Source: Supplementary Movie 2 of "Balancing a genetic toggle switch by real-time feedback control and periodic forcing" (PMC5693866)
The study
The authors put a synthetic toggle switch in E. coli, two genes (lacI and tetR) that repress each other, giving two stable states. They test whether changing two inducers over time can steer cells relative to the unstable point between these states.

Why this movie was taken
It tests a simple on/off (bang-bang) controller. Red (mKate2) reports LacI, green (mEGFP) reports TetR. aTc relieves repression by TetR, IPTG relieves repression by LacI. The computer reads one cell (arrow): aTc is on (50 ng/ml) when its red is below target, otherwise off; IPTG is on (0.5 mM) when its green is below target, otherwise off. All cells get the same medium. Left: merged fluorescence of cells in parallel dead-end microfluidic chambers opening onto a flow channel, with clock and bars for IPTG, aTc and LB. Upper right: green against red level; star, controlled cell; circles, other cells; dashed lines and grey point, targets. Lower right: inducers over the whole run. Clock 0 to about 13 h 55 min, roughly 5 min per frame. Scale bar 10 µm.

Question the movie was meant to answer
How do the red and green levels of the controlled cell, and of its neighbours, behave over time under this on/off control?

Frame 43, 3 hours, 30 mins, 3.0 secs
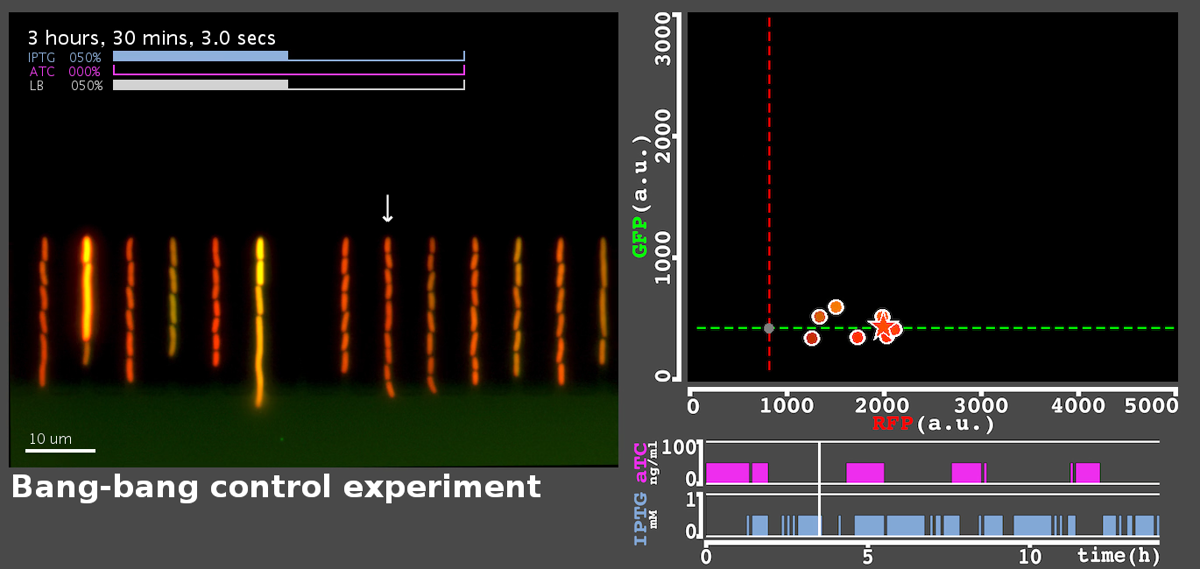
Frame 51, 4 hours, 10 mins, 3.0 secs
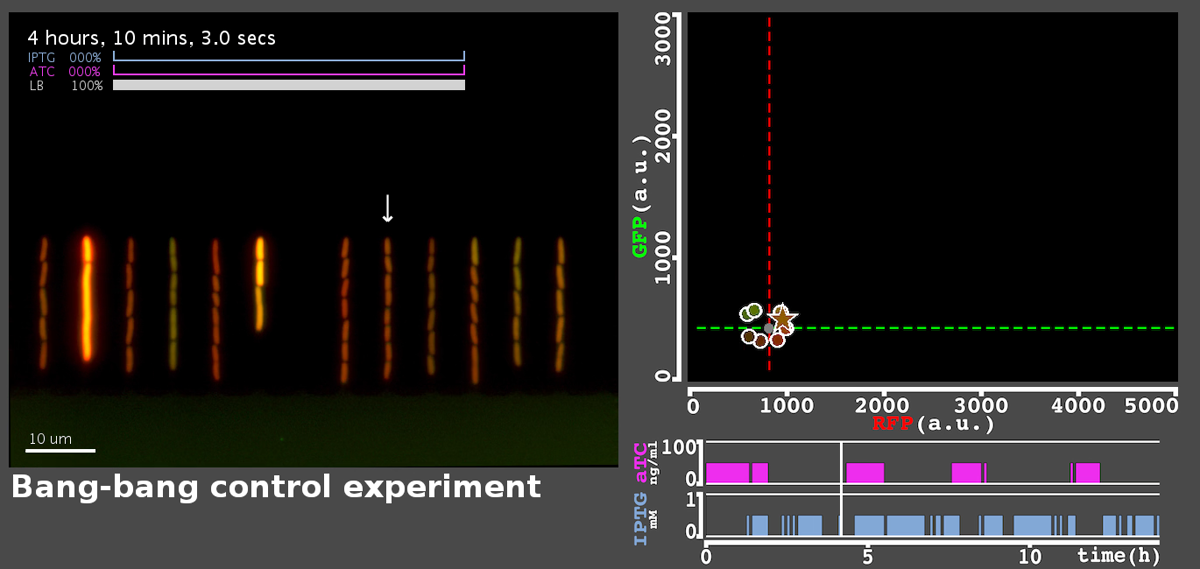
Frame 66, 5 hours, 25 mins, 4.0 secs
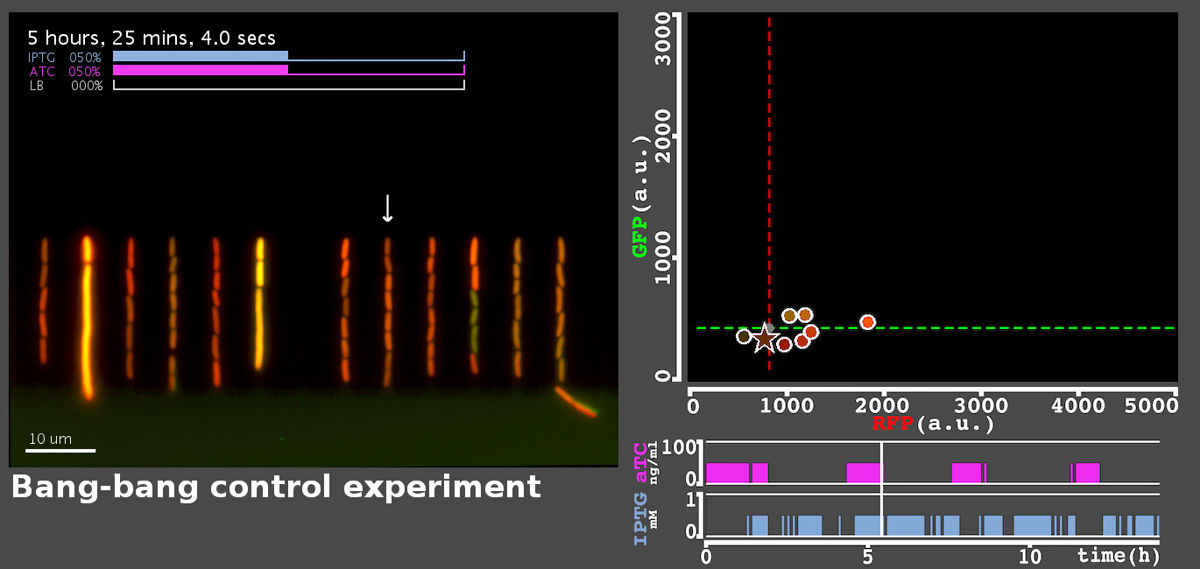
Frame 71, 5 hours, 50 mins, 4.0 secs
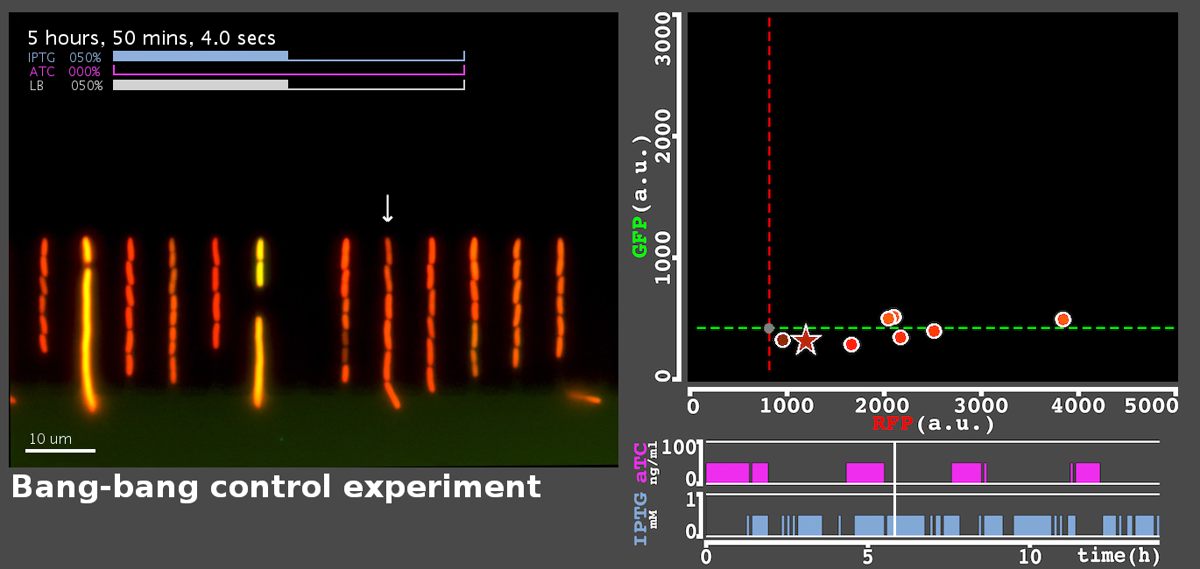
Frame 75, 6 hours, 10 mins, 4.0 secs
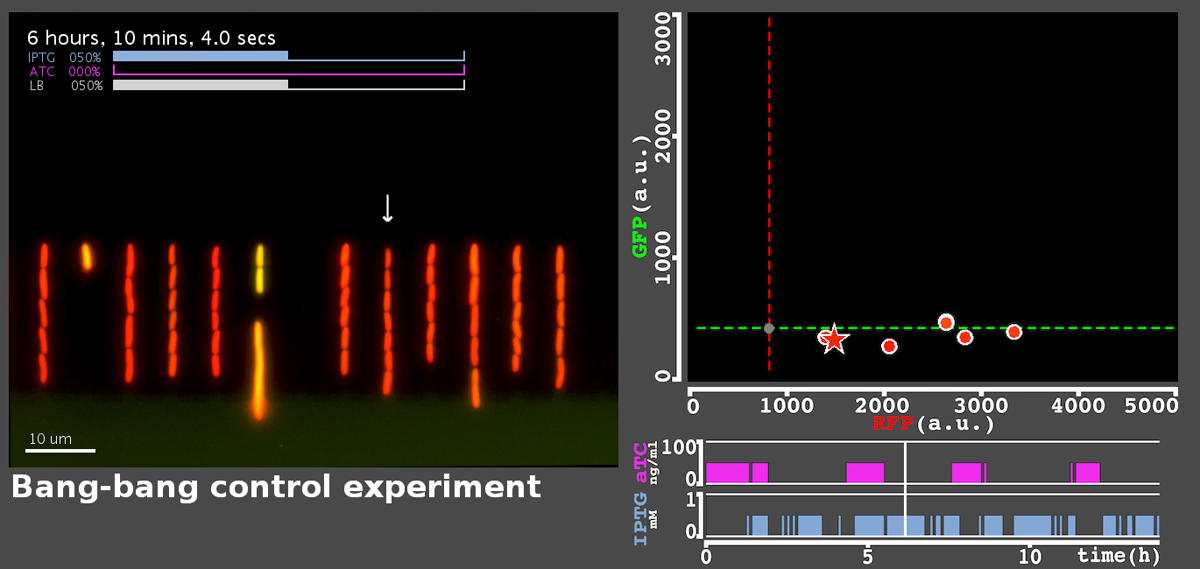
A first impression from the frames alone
One column leads toward mEGFP at all three troughs, suggesting a bias inherited over many generations. Frames: this whole column has a higher mEGFP-to-mKate2 balance than most neighbours at 3 h 30–4 h 45, again at 7 h 35–8 h 20, and again at 11 h 10–12 h, yet becomes mKate2-rich in between. Established: columns derive mainly from the retained closed-end cell. Inference: at a 38 min doubling the bias spans about a dozen generations and two full resets of reporter level, so diluted reporter alone cannot carry it. Plasmid copy number, a mutation, or a local chamber effect on inducer supply could.

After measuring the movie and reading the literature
One bacterial column stays greener for eight hours
In a shared on/off inducer regime, 1 of 8 healthy columns of E. coli was the greenest at 3 of 3 low points of red, over about 8 hours and a dozen divisions, but the lead was gone by the end and the movie cannot say whether the family of cells or the chamber caused it.

Every cell in this movie meets the same inducers, switched to suit one controlled cell. The first reader saw one column, five places away, lead toward green at all three low points of red and proposed a bias inherited over many generations. What the movie cannot do comes first: each chamber holds one family of cells, so family and chamber are never separated, and nothing molecular was measured.

The observation stands. Among 8 healthy columns, this one is greenest at 3 of 3 troughs (+0.63, +0.87, +0.25 log2 above the median). Two filamentous columns, excluded from the ranking, are at times as green. Column order agrees across troughs (Kendall W 0.91, p=0.00008), but a few extreme columns carry this: without three of them agreement falls to 0.3, 0.9 and 0.1. By the end the column ranks fifth.

The reader's 'two full resets' did not happen. Green never disappears, and the column is still second or third greenest at the red peaks. The bias is carried continuously. About 11 divisions separate the first and third troughs, so diluted protein alone cannot explain it (inference). Faster growth does not either: doubling time is 36.8 min against 35.9-38.7. Red is low while green is high, which speaks against a gene dosage that raises both.

For lineage: the lead fades without the column moving, opposite extremes are adjacent, and at frames 146-158 one small sub-lineage in this chamber stays green while cells above turn red. For the chamber: 82% of variance lies between chambers, and part of the column difference persists to 550 min. A simulation with the paper's rate constants kept rank only when the two operons differed lastingly and independently, and even then reached the observed agreement in 7-24% of runs; it also ran far too red, so it decides little. I put lineage at 45%, chamber at 30% and the switch's own memory at 17%.

Of three other movies, Movie 3 repeats the ranking, Movie 1 is confounded by diverging fates, and the forced cycles of Movie 4 speak against it.

The paper plots these ratios as unlabelled lines (Fig. 3c), mentions heterogeneity and stresses that all cells followed the controlled one. The nearest paper opened reports ten-generation memory of some traits in E. coli, trap niches as a confounder, and only two-generation memory for plasmid-borne GFP (PMC7932692). What is left as new is a modest description: a few columns kept their balance order for hours. The cause is open.

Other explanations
1. Fixed chamber effect (inducer or nutrient supply, trap size): about 30%. For: 82% of variance between chambers; stable component to 550 min; trap micro-niches are documented (PMC7932692). Against: c4's lead fades in the same chamber; opposite extremes c4 and c5 are adjacent; one chamber can hold cells 1.8 log2 apart; growth is equal. Not excluded.

2. Toggle memory (slow dynamics near the unstable point): about 17%. For: cells are held near the saddle. Against: model memory 1-2 h (a 0.7 log2 kick falls to 0.15 in about 2 h), but the model is off-target, so this is not excluded.

3. Copy number scaling both operons equally: about 4%. Against: opposite shifts in red and green; model adds no persistence. Both operons share one plasmid at 10-12 copies.

4. Mutation: about 3%. Against: the lead is lost by the end.

5. Optical artefact: about 1%. Against: adjacent columns take opposite extremes; local background 1.8-8 counts; trough values in healthy columns are not saturated.

6. Faster dilution in c4: not supported; doubling time 36.8 against 35.9-38.7 min.

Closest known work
Nearest opened: PMC7932692, Vashistha 2021 (passages read). Same: E. coli lineages in traps remember some traits for about 10 generations, and trap micro-niches confound this. Differs: no toggle switch; plasmid-expressed GFP concentration was remembered for only about 2 generations. Left as new: the descriptive case that a few columns keep their toggle balance order over about 11 divisions between the first and third trough under a shared oscillating input; not its cause.

PMC5693866 (source, opened): same data; acknowledges heterogeneity and plots ratios without a rank analysis.

PMC10960800 (passages read): plasmid copy-number variability causes expression noise; no toggle switch, no column ranking.

Openings only: PMC5938360 (dead-end channels affect E. coli growth); PMC8624834 (heterogeneity and toggle stability, theory); PMC10359894 (lineage memory of mar expression).

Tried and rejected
Growth-rate difference: measured, none. One column picked after the fact: a test on all 8 columns still gives p=0.00008, but extremes drive it. Optical halo or saturation: checked. Identical-cell noise and equal copy-number scaling: simulated, neither gives the ranking, but the model is off-target. Not run, calls used up: a closed-loop simulation matched to the trough level; tracking of numbered dots in the plot panel. Cannot be run: separating lineage from chamber; plasmid copy number. Plasmid loss in the dim green sub-lineage: undecided, since green falls about as dilution would but red does not and display levels flicker. The depth-lag test ran for c4 only before a script error: 0.39, 0.42, 0.31, 0.16, -0.10, -0.15, -0.18 at 0-30 frames.

